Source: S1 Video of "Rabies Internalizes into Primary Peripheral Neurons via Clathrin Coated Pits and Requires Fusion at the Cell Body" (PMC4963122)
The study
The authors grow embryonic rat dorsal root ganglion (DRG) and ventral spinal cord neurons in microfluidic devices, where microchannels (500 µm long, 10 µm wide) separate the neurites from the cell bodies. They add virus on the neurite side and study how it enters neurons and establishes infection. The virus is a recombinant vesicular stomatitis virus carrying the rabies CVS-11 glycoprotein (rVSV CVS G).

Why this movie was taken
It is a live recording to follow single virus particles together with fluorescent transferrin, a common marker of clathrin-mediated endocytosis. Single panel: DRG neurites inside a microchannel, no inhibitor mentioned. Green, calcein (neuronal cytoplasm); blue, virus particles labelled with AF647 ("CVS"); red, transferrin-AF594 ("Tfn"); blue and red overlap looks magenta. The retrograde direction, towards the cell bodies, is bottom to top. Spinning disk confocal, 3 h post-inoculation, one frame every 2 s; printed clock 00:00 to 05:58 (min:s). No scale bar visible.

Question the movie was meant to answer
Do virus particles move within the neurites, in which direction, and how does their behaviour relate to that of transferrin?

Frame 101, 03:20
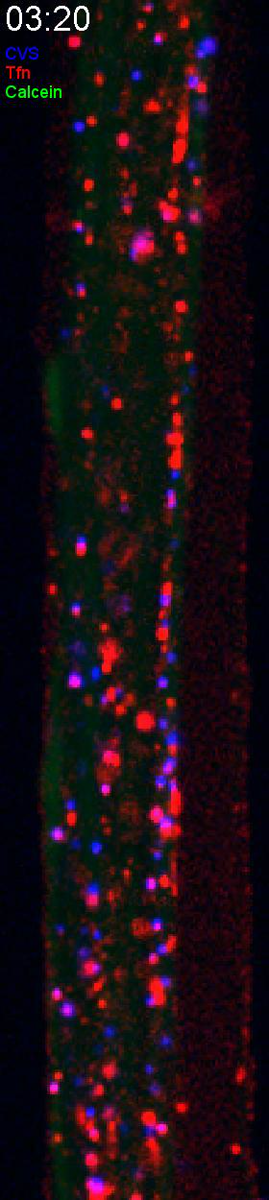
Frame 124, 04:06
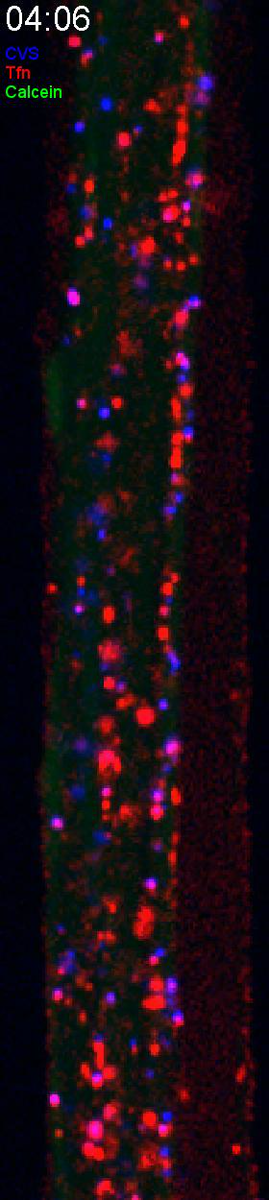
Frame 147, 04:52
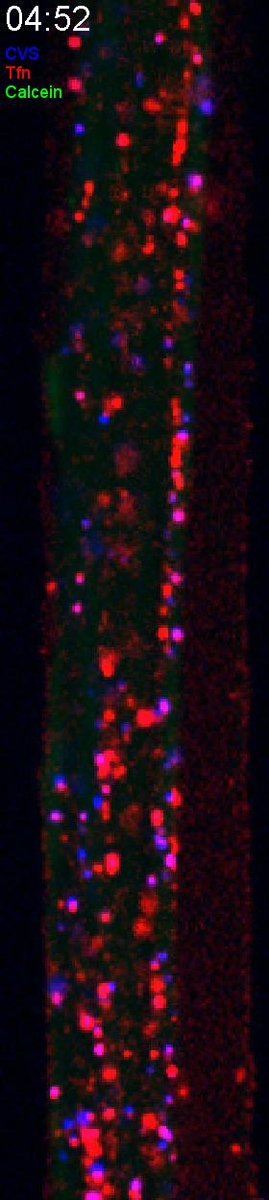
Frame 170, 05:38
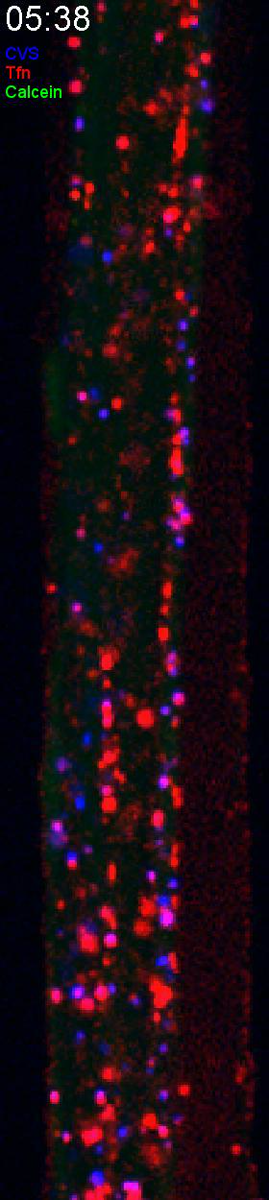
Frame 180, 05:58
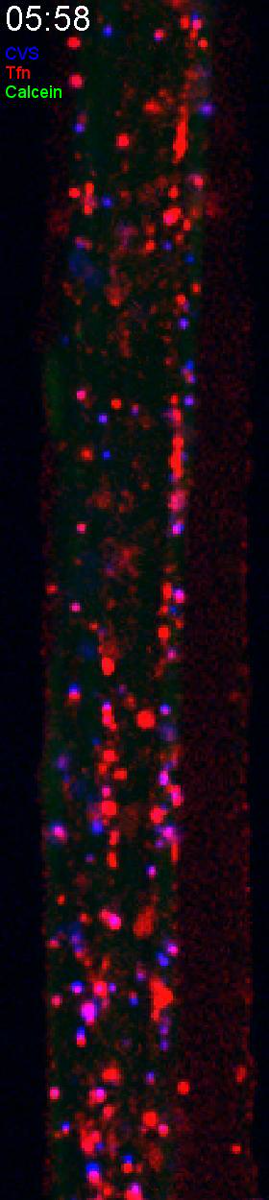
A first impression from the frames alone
A parked virus keeps its place while the transferrin spot beside it disappears. From about 03:24 to 04:56 a CVS spot and a pinkish spot rich in transferrin sit side by side. Their separation has a lateral component and stays nearly constant while both shift slightly away from the somata. By 05:06 the transferrin-rich partner is gone, but a CVS spot remains at essentially the same place to 05:58. Sequential colour capture displaces moving carriers along their path, so it does not readily explain a lasting sideways offset between nearly stationary spots. Inference: these are two tethered compartments, or one compartment with separate subdomains, from which transferrin leaves while virus is retained. That could be a view of recycling cargo separating from virus. Departure of an unrelated neighbour, or a focus change, is also possible.

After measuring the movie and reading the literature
Two parked virus carriers; one simply drives away
In the one pair examined, the transferrin-rich spot beside a parked rabies-coated virus did not fade or leave its virus behind: it held a virus signal of its own and moved away from the cell bodies with that signal, so this event does not show transferrin being sorted away from virus.

The first reader saw a virus and a transferrin-rich spot parked side by side. The transferrin spot seemed to disappear while the virus stayed, perhaps recycling cargo separating from virus. Stepping through the frames confirms the pairing but reverses the meaning, for this one pair.

What could not be tested comes first. There is no membrane marker, z-stack or simultaneous capture, and no independent movie: S2 is a crop of this recording and S3 has no transferrin. Whether the two spots were ever physically linked, and what moved them, is therefore unknown.

The pairing is real. The spots lie 12.0 +/- 1.9 px apart, 7.5 px of it sideways, in 55 of 55 frames from 95 to 149. Registration drift is below half a pixel. The virus spot A stays to the end, although bright carriers pass over it around frames 162-168.

The pinkish spot P was never transferrin alone. A CVS peak distinct from A lies on it in 53 of 60 frames; blue there has median 138 against 32 at the mirror position, higher in 45 of 55 frames. The pure-transferrin cluster gives only 19-25 in blue, so this is not bleed-through. Nor does P fade. From frame 149 it slides distally and its red merges with the saturated cluster by frame 155, which is why it seemed to vanish in sampled stills. Its CVS spot is found in 20 of 20 frames from y 966 to 1055, whereas the same path on 22 earlier time shifts is matched in 0-3 of 20. Transferrin re-emerges with it beyond the cluster. During the crossing itself, about frames 155-158, continuity rests on the blue spot and includes one larger step.

The history agrees. A drifted into place by frame 78 and P settled by about frame 96, though the start of both tracks is crowded. At frames 139-140 P jumped 8 px while A stayed still; frame-to-frame steps correlate only 0.14. Two carriers sharing a parking zone fit best; separate membranes are inferred.

A survey of 47 long virus stalls gave two candidates for transferrin loss: one a tracking swap, one fluctuating and unconvincing. It had no positive control, so it does not show that sorting never happens.

The source paper reports co-transport, and Fig 7C plots carriers of this movie running and parking; this pair is not described in the passages read. Pauses and minority backward movement of rabies virus in DRG axons are published in PMC4148448. This is an ordinary departure of a co-packaged carrier, with one slow distal run as its only curiosity.

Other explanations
1. Transferrin leaves a shared compartment while its virus stays (first reader's main inference): about 0.02. Against: CVS leaves with the departing spot (20 of 20 frames), A's CVS and weak red are unchanged, and they arrived separately. A split in which each part keeps some virus is rival 2.
2. Linked subdomains, or one tethered organelle that splits: about 0.03. For: near-constant spacing for 55 frames and the same stopping zone. Against: separate arrival, solo 8 px jump, step correlation 0.14-0.19. Not excluded without a membrane marker.
3. Focus change, bleaching or display scaling: under 0.01. Against: P moves in both channels while A and the cluster stay bright. Near-constant saturated fractions hint at per-frame scaling, so intensities are only relative.
4. P merged into the cluster and another carrier emerged: about 0.02. Against: one continuous blue candidate in the lane above threshold at f150-158 and the shift control; for: the crossing is crowded. This would change P's later path, but would still leave CVS on P when it left A (blue 101-153 at f149-154).

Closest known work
Nearest opened: PMC4148448 (passages). Rabies virus in compartmentalised DRG axons shows stop-and-go motion, pauses, and a minority of anterograde (backward) velocity events (under 10% with p75NTR, over 17% without); Movie S9 describes a stationary virus that moves when p75NTR arrives and pauses when it leaves. Same: parking and backward movement of rabies carriers. Different: p75NTR/NGF rather than transferrin. What is left as new: only that one such distal run carried transferrin after a pause beside another virus.
PMC4963122 (source; passages and figures opened): same recording, co-transport and stops; this pair not mentioned.
PMC6823667 (review passages opened): stationary cargo can stall other cargo in neurites. Same in kind; not virus.
PMC6385319 (abstract opening only): Rab5 endosomes move both ways in axons with retrograde bias.

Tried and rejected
- First automatic tracking lost P's red at f140 and let P's blue slip onto A. Discarded; P re-tracked with no lost frames f90-154.
- Survey for stalled virus losing transferrin: 47 CVS stalls of at least 25 frames; the two largest red drops of 47 were inspected. At 924,59 the tracker swapped to a dim neighbour while the two-colour spot was still bright. At 505,171 red fluctuates with passing carriers and a nearby red streak, dims around f122-126, and partly returns by f140-148; not convincing, but a real loss there is not excluded. The survey was not tested on a known positive and is weak in crowded lanes, so it does not show that sorting is absent.
- Matching S2 without rescaling was invalid; replaced by a check.
- Frequency of distal two-colour runs was not counted, so no rate is claimed.

